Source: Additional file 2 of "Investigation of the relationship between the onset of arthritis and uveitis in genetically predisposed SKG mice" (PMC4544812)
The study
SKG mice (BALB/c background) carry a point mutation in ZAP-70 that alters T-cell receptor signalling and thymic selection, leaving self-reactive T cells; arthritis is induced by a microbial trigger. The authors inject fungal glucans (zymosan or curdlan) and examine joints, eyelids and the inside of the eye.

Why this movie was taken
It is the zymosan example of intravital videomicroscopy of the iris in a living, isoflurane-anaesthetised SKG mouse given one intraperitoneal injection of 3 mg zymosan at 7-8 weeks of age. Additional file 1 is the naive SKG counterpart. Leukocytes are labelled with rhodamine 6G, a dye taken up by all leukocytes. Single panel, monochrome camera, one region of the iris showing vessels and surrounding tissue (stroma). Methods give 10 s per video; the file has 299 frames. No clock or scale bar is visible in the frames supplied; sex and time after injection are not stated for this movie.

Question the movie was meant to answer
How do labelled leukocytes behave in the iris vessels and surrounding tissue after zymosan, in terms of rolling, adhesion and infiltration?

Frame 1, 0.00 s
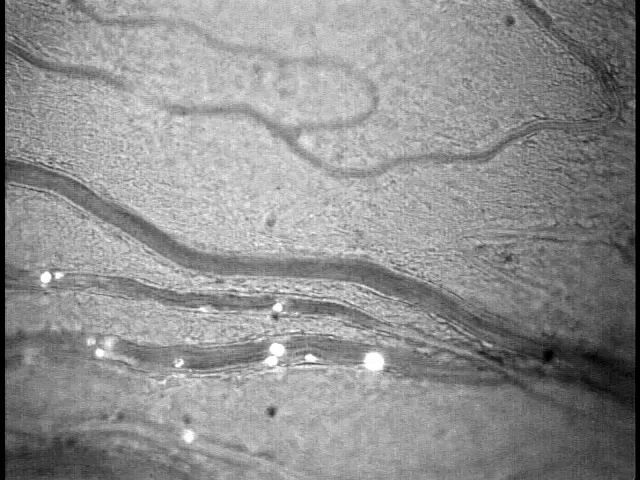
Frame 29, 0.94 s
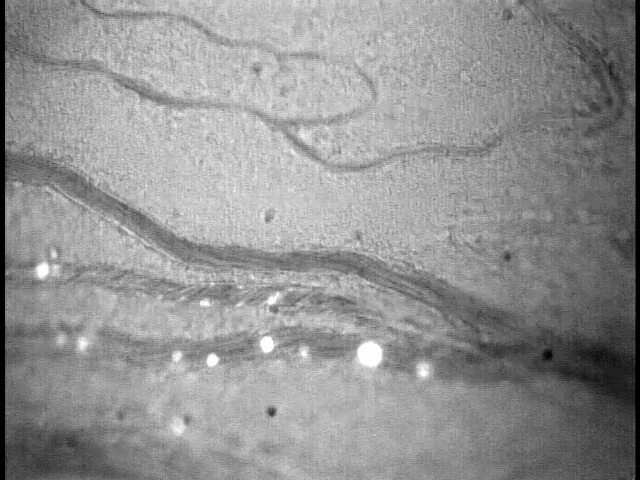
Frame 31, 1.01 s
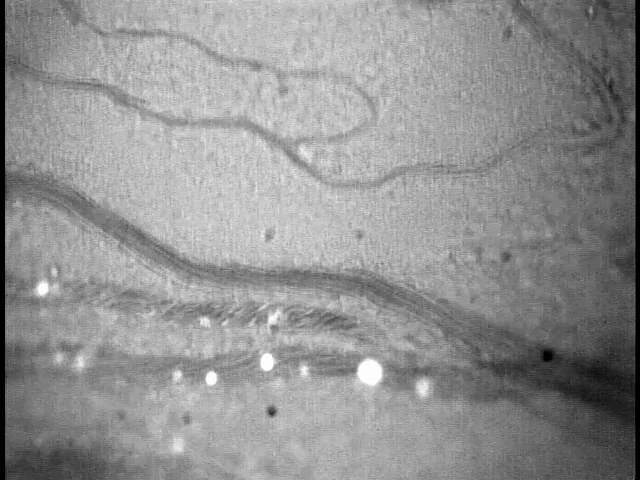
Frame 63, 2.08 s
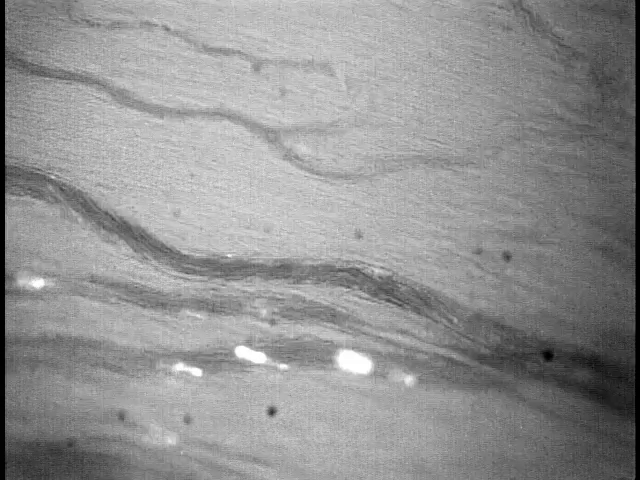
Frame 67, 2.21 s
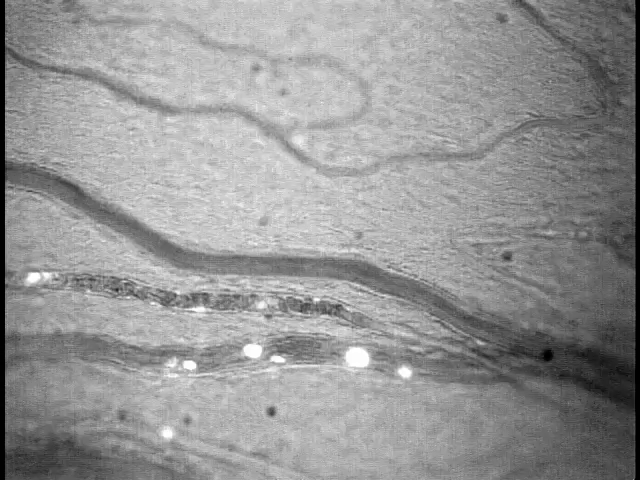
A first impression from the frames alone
Two small rollers in turn pass beside or under the same large bound leukocyte and are released just downstream of it. Seen: at 0.00-0.27 s a small cell lies against the second-largest leukocyte, then jumps downstream by 0.94 s. At 2.28-2.58 s a second small cell slides under the same large cell, emerges on its downstream edge, and streaks past the pair by about 2.8 s. The notes treat these as separate random bond failures, but both releases happen at the same bound cell. Established: a bound cell that fills part of a small lumen raises shear in the remaining gap and disturbs flow around it. Inference: a large slow leukocyte may act as a local release gate, through fast flow in the gap, collision or loss of wall contact, so it redistributes small rollers downstream. Only two events are seen, so chance is possible.

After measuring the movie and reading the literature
Small rolling cells jump near a larger one
In one clip of an inflamed mouse iris vein, both small white blood cells that came near the same larger rolling cell leapt forward and were caught again downstream, but they started from opposite sides of it and neither small cell seen beside a second large cell leapt, so a release effect is not shown.

What cannot be settled comes first. A release gate needs leaps to be commoner beside large cells over many clips, and needs the flow in the gap. Only one clip can be counted, and the flow cannot be measured.

The lower iris venule holds a queue of labelled leukocytes creeping leftwards with the flow. Both small cells that came near the second-largest one, 2 of 2, leapt. The leaps are real: after tissue motion is removed, stationary cells stay put while these move 40 to 110 px. The first cell is already touching the large one, just ahead of it, when the file opens. It creeps with it for some 22 frames, runs about 40 px in five frames and stops. The second comes from upstream and speeds up while still about 20 px short of the large cell's centre. It passes on the lower-wall side as a streak and is caught about 100 px further on. So "released just downstream" is wrong for the second, passing is unseen for the first, and neither is lost to the stream. The large cell is itself rolling.

The evidence on a neighbour effect is split. Against it, 0 of 2 small cells beside the largest leukocyte leapt: one stayed close upstream for 83 tracked frames, and a dimmer one crept on from its downstream edge. The largest cell surged about 13 px with no tracked cell within 40 px, and the second small cell had already stepped about 10 px well upstream. For it, an automatic search finds that the two largest leaps were both by that one cell, and the near/far rate test gives p from 0.013 to 0.148 over seven cut-offs, below 0.05 in two. Those numbers rest on three leaps, non-independent frames and cut-offs chosen afterwards, and leave out one downstream run-off seen in the kymograph. The first leap also starts as a tissue jerk ends; the second does not.

The simplest account is jerky rolling. Tether breakage is known to give forward jumps and renewed rolling. That is inferred here, since no tether is visible. Published flow work that I opened stresses lowered drag and capture beside or behind a bound cell, which fits poorly with release from the lee.

The paper plots only counts of rolling, adherent and infiltrating cells. Its Fig. 3B is a still that matches the moment just after the second leap, without comment. The naive movie has too few labelled cells to serve as a test.

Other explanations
(1) Local flow effect of a large neighbour (gap shear for s2; drag rising as s1 leaves the lee), about 20%. For: 2 of 2 small cells near L jumped; L spans over half the projected lumen; s2 accelerates as it closes; some cut-offs give p < 0.05. Against: 0 of 2 beside LL jumped; opposite geometries; s1 sat against L for at least 22 frames first; saturation inflates size; no flow measured.

(2) Tissue jerk, probably breathing, dislodges cells, about 10% as sole cause. For: s1's jump starts as the f16-23 jerk ends; LL's surge overlaps f149-155; the s2 run-off follows it. Against: event 2 (f76) starts 6 frames after the f62-70 jerk; most jerks yield no jump; jerk frames plus six after them are 42% of the clip, so coincidence is easy.

(3) A weak patch of wall or the vessel bend, about 5%. For: starts at x about 257 and 281 are only about 24 px apart on the tissue. Against: L crosses x 270 -> 219 smoothly, though nearer mid-lumen in projection.

(4) Registration artefact: rejected; stationary cells in the same frames stay put while s1 and s2 move 40-110 px.

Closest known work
PMC4928115 (passages opened), nearest: rolling mouse neutrophils make forward microjumps when a tether breaks; several breaks within about 0.5 s gave a very large jump. Same: sudden forward jump, then rolling again. Differs: in vitro on P-selectin, tethers seen, no large neighbour.

PMC8230032 (review, passages opened): tether breakage gives a transient rise in rolling speed in flow chambers and living mice, jumps about 2 um. No neighbour effect in the passages read; no scale bar here, so lengths cannot be compared.

PMC3281875 (passages opened): flow and drag round an adherent neutrophil meeting a tumour cell. Shear above an adherent cell is raised about 2-3 fold, but drag on the arriving cell falls and capture is on the downstream side. It cites strong wall-stress gradients when cell/vessel diameter exceeds 0.5. Same: a bound cell's flow field acting on a second cell. Differs: in vitro, tumour cell, capture rather than release.

PMC6828708 (passages opened): adherent neutrophils disturb venular flow and favour platelet aggregation downstream. Differs: platelets, capture.

Searches returned no direct report of release of rollers by a large leukocyte. What would be left as new is only that neighbour effect, which is not shown here.

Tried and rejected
LoG tracking hopped between neighbours for the large cells and failed on fused blobs in early frames (L at f8-16 unreliable, so f1-22 slopes are approximate); replaced by thresholded components from f22, with L interpolated over f1-21 in a check. The first near/far count used jumps picked by eye (p 0.08-0.20); the automatic count over seven cut-offs replaces it. Peak finding for the untethered cell is distorted near L, so its speed in the gap is untested. Middle venule kymograph: one slow roller, one static cell, faint streaks; no clear small-past-large event. A cell arriving at f181-188 slows to a creep just past R, a small cell: capture, not release. The origin of the dim blob at LL's downstream edge is hidden by saturation. First registration call failed.

